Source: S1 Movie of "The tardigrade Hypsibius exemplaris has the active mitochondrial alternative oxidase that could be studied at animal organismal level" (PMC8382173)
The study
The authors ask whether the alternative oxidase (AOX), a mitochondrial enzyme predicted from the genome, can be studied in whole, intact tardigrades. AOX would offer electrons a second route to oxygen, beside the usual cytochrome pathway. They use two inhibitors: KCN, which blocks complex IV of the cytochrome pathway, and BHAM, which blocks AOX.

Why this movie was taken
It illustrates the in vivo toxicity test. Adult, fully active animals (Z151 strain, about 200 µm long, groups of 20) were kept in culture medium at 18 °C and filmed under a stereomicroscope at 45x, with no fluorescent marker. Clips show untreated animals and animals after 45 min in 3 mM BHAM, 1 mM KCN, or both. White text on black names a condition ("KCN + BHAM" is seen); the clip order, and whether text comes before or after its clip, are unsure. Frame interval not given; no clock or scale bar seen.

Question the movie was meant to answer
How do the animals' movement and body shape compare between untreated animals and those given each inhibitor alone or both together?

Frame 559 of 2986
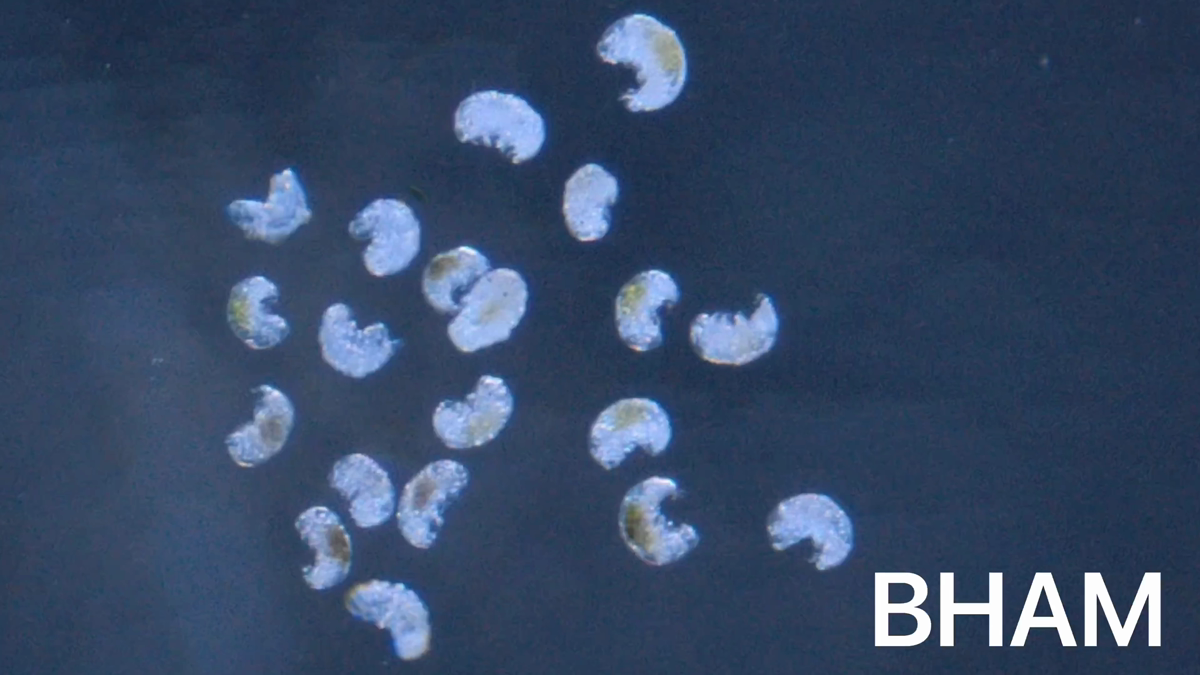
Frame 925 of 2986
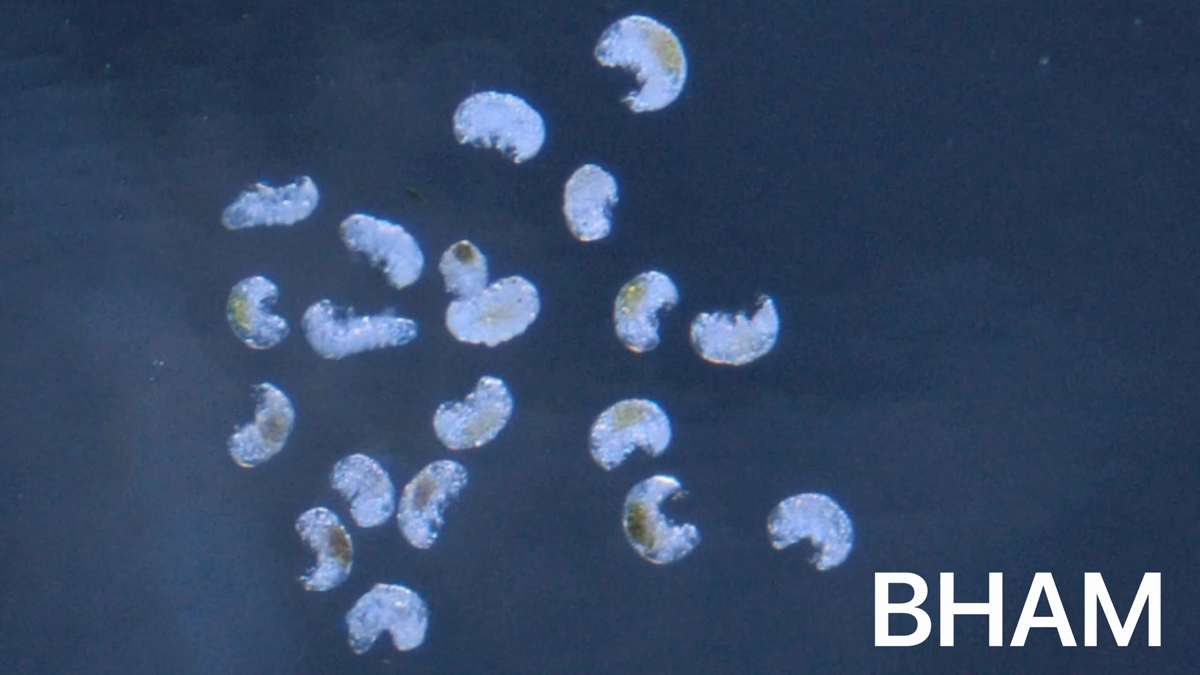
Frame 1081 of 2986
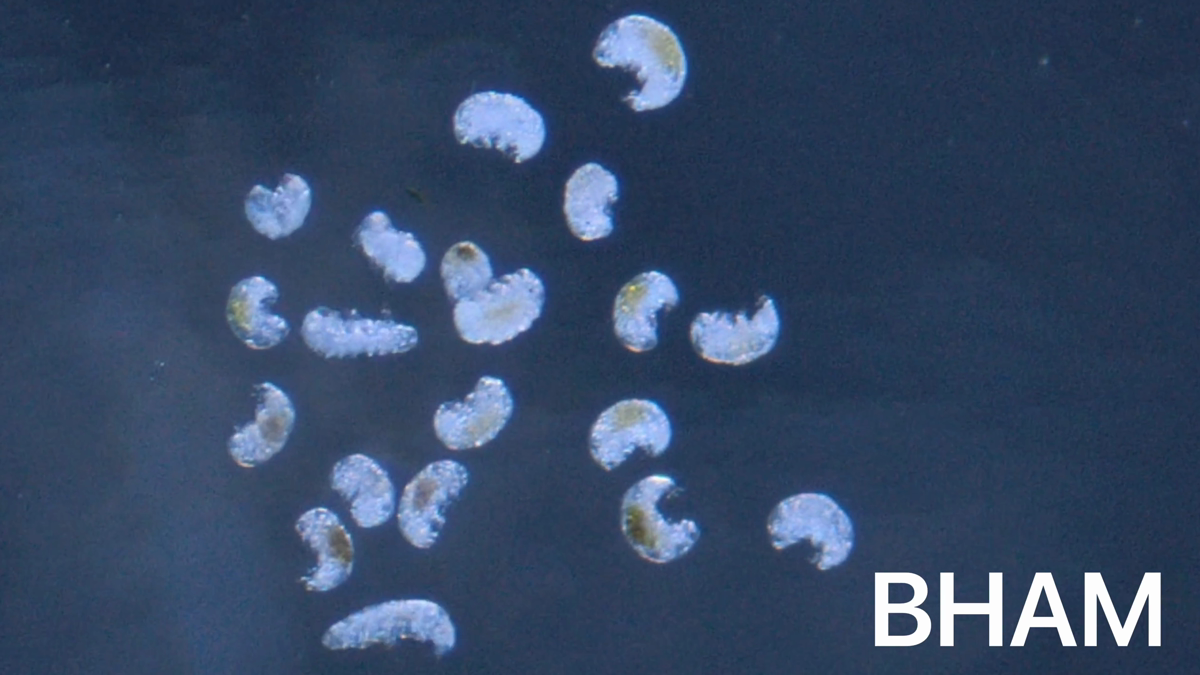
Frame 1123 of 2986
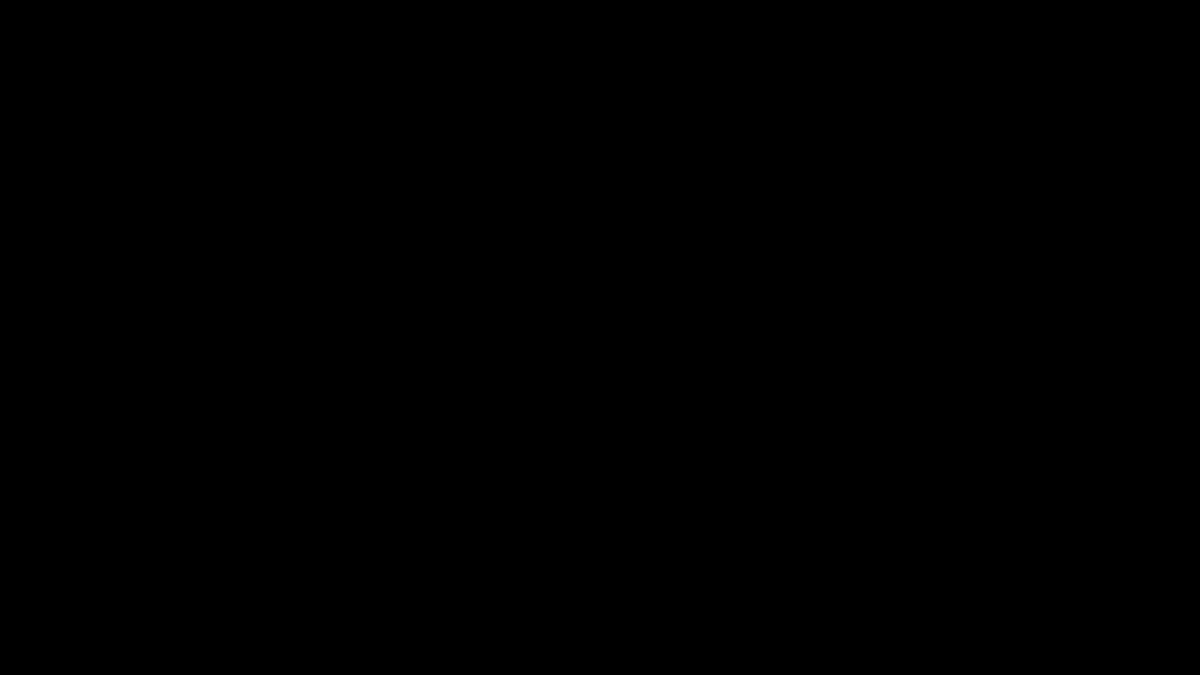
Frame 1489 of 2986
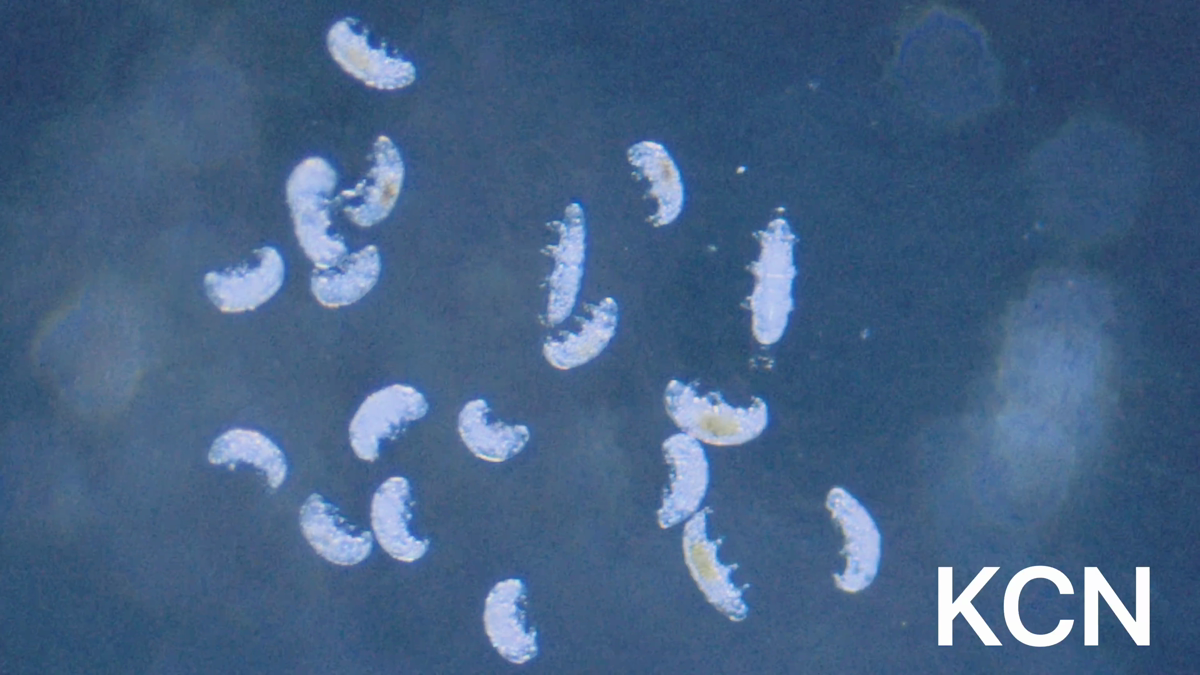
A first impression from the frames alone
Posture under both inhibitors goes opposite to BHAM alone, so posture looks non-additive even though the movement counts do not prove an interaction. Seen: BHAM animals are mostly ventrally curled, KCN animals have mixed bends, and animals given both are nearly all extended with legs out and no tight C. If BHAM simply added its own effect to that of KCN, the combined group should curl as much as the KCN group or more. Instead it is straighter than either single-inhibitor group. The notes concede that independent effects could explain the stillness, but that argument does not cover body shape. Inference: the BHAM curl probably needs ATP-dependent ventral muscle tone, which fails only when both routes are closed. The extended body would then be a passive shape set by turgor and cuticle. Rigor, handling differences or one-group-per-condition chance remain possible.

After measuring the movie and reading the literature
Blocking both breathing routes straightens water bears
Water bears given either respiratory poison alone are mostly bent or curled, but all 18 measurable animals given both lie nearly straight, legs out and almost motionless; the paper reports this, and it matches the known suffocation posture of these animals.

An untreated water bear on a smooth dish bends, straightens and bends again. Animals given both respiratory inhibitors do not: all 18 that could be measured lie nearly straight, legs out, with a length/width ratio above 2.5, against 4 of 19 with KCN, 0 of 19 with BHAM and 5 of 19 controls. Across frames the means are 3.38, 2.33, 1.66 and 2.13, where addition predicts about 1.9 for the pair. The observation is confirmed. The tests its mechanism needs (ATP, stiffness, washout, replicate dishes) cannot be run here.

Three results cut against the first wording. Controls are often curled, and in single frames do not differ from BHAM animals; BHAM mainly removes the straight phases (32% of control outlines, 2% with BHAM). Curling is not a BHAM signature, since KCN and antimycin A give it too. KCN alone already straightens somewhat relative to BHAM. The combined animals are almost, not provably wholly, still: after drift removal 16 of 18 objects are near the noise, but they overlap with KCN.

None of this is new. The paper states that single inhibitors give a 'croissant' and both, in either order, a 'stretched/inflated shape' within a minute, scores it in Fig 2 and pictures it in S1 Fig with solvent and order controls. There, 8 of 8 combined panels are mostly straight by eye, and KCN alone does not straighten as fully. That answers the first reader's main refutation. No panel films a curled animal opening.

Why straight? The two routes to oxygen back each other up, so respiration itself is non-additive: about 5.0 untreated, 4.9 with BHAM, 2.7 with KCN and 0.6 with both; single traces agree. Near-zero respiration should give the known asphyctic state, described as immobile, inflated and stretched, with protruding legs, in a hypoxia study that includes this species (PMC10507709). The posture contrast is then expected from redundancy plus asphyxia. Posture is not a plain readout of respiration, however: BHAM leaves oxygen use unchanged in the short assay, yet most animals have stopped crawling by 45 min.

Loss of energy-dependent ventral tone, the first reader's mechanism, is plausible and untested. Rigor fits poorly. Osmotic swelling is the published alternative; the movie shows no clear gain in outline area, but has no scale bar. Death is not excluded. One marine species instead contracts into a tun under an uncoupler (PMC10620314), so the rule should not be widened beyond the animals counted.

What is left is a per-animal measurement the authors declined to make. The pattern is real and already reported.

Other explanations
1. Osmotic swelling stretches the body whatever the tone (about 30% as main cause). For: Nelson et al. 2015 as cited in PMC10507709; paper's 'stretched/inflated'; DNP animals 'passive and bloated' (PMC3877342). Against: onset within 1 min; no clear area gain, though without a scale bar.
2. Rigor (about 5%). For: stillness. Against: it should lock a bend; animals given BHAM and then KCN are straight in stills, though at 30 min KCN is added before BHAM alone has changed shape.
3. Death: cannot tell, and compatible with 1 or asphyxia. No return within 2 h; no washout test.
4. One-dish chance or handling (<3%). Against: 8 of 8 S1 Fig panels, both orders; two repeats per legend.
5. Methanol (<2%). MetOH alone and KCN-MetOH do not straighten animals.
6. Off-target BHAM effect seen only under KCN (about 5-10%). No second AOX inhibitor or knockdown was run.
7. Segmentation or viewing-angle artefact (<3%). Three thresholds, a second method with touching animals split, and visible by eye.

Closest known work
Nearest: PMC8382173 (source; opened): same animals, same posture contrast, stated and pictured. Left over: per-animal shape numbers and the arithmetic contrast.
PMC10507709 (opened, passages): hypoxia in R. cf. coronifer and H. exemplaris; immobile, inflated, stretched, legs out; linked via Nelson et al. 2015 to lost osmoregulation. Same end posture, by oxygen removal; its photograph is of R. cf. coronifer.
PMC3877342 (opened, passages): DNP makes R. coronifer 'passive and bloated', reversibly, and blocks tun formation. Same energy-shape link; other species and drug.
PMC13257105 (opened, passages): 100 mM KCN for 10 min immobilises H. exemplaris; all recover on washout; calls for BHAM tests. No such posture in passages read.
PMC8015188 (opened, passages): AOX and BHAM in Milnesium anhydrobiosis; no such posture found.
PMC10620314 (opened, passages): DNP makes a marine tardigrade form a tun, the opposite shape.

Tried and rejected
Crashed scripts: checks, rewritten as 16 and 37. Rejected: 'BHAM curls animals beyond control' in single frames (p about 0.75), kept only as loss of straight phases; inflation from area; frozen video; 'no movement at all' in the combined group, since residuals overlap with KCN; solvent, order and single-dish explanations. S1 Fig panels were judged by eye because the images are not in the sandbox. Could not be run: replicate-dish interaction test, washout, ATP, stiffness.

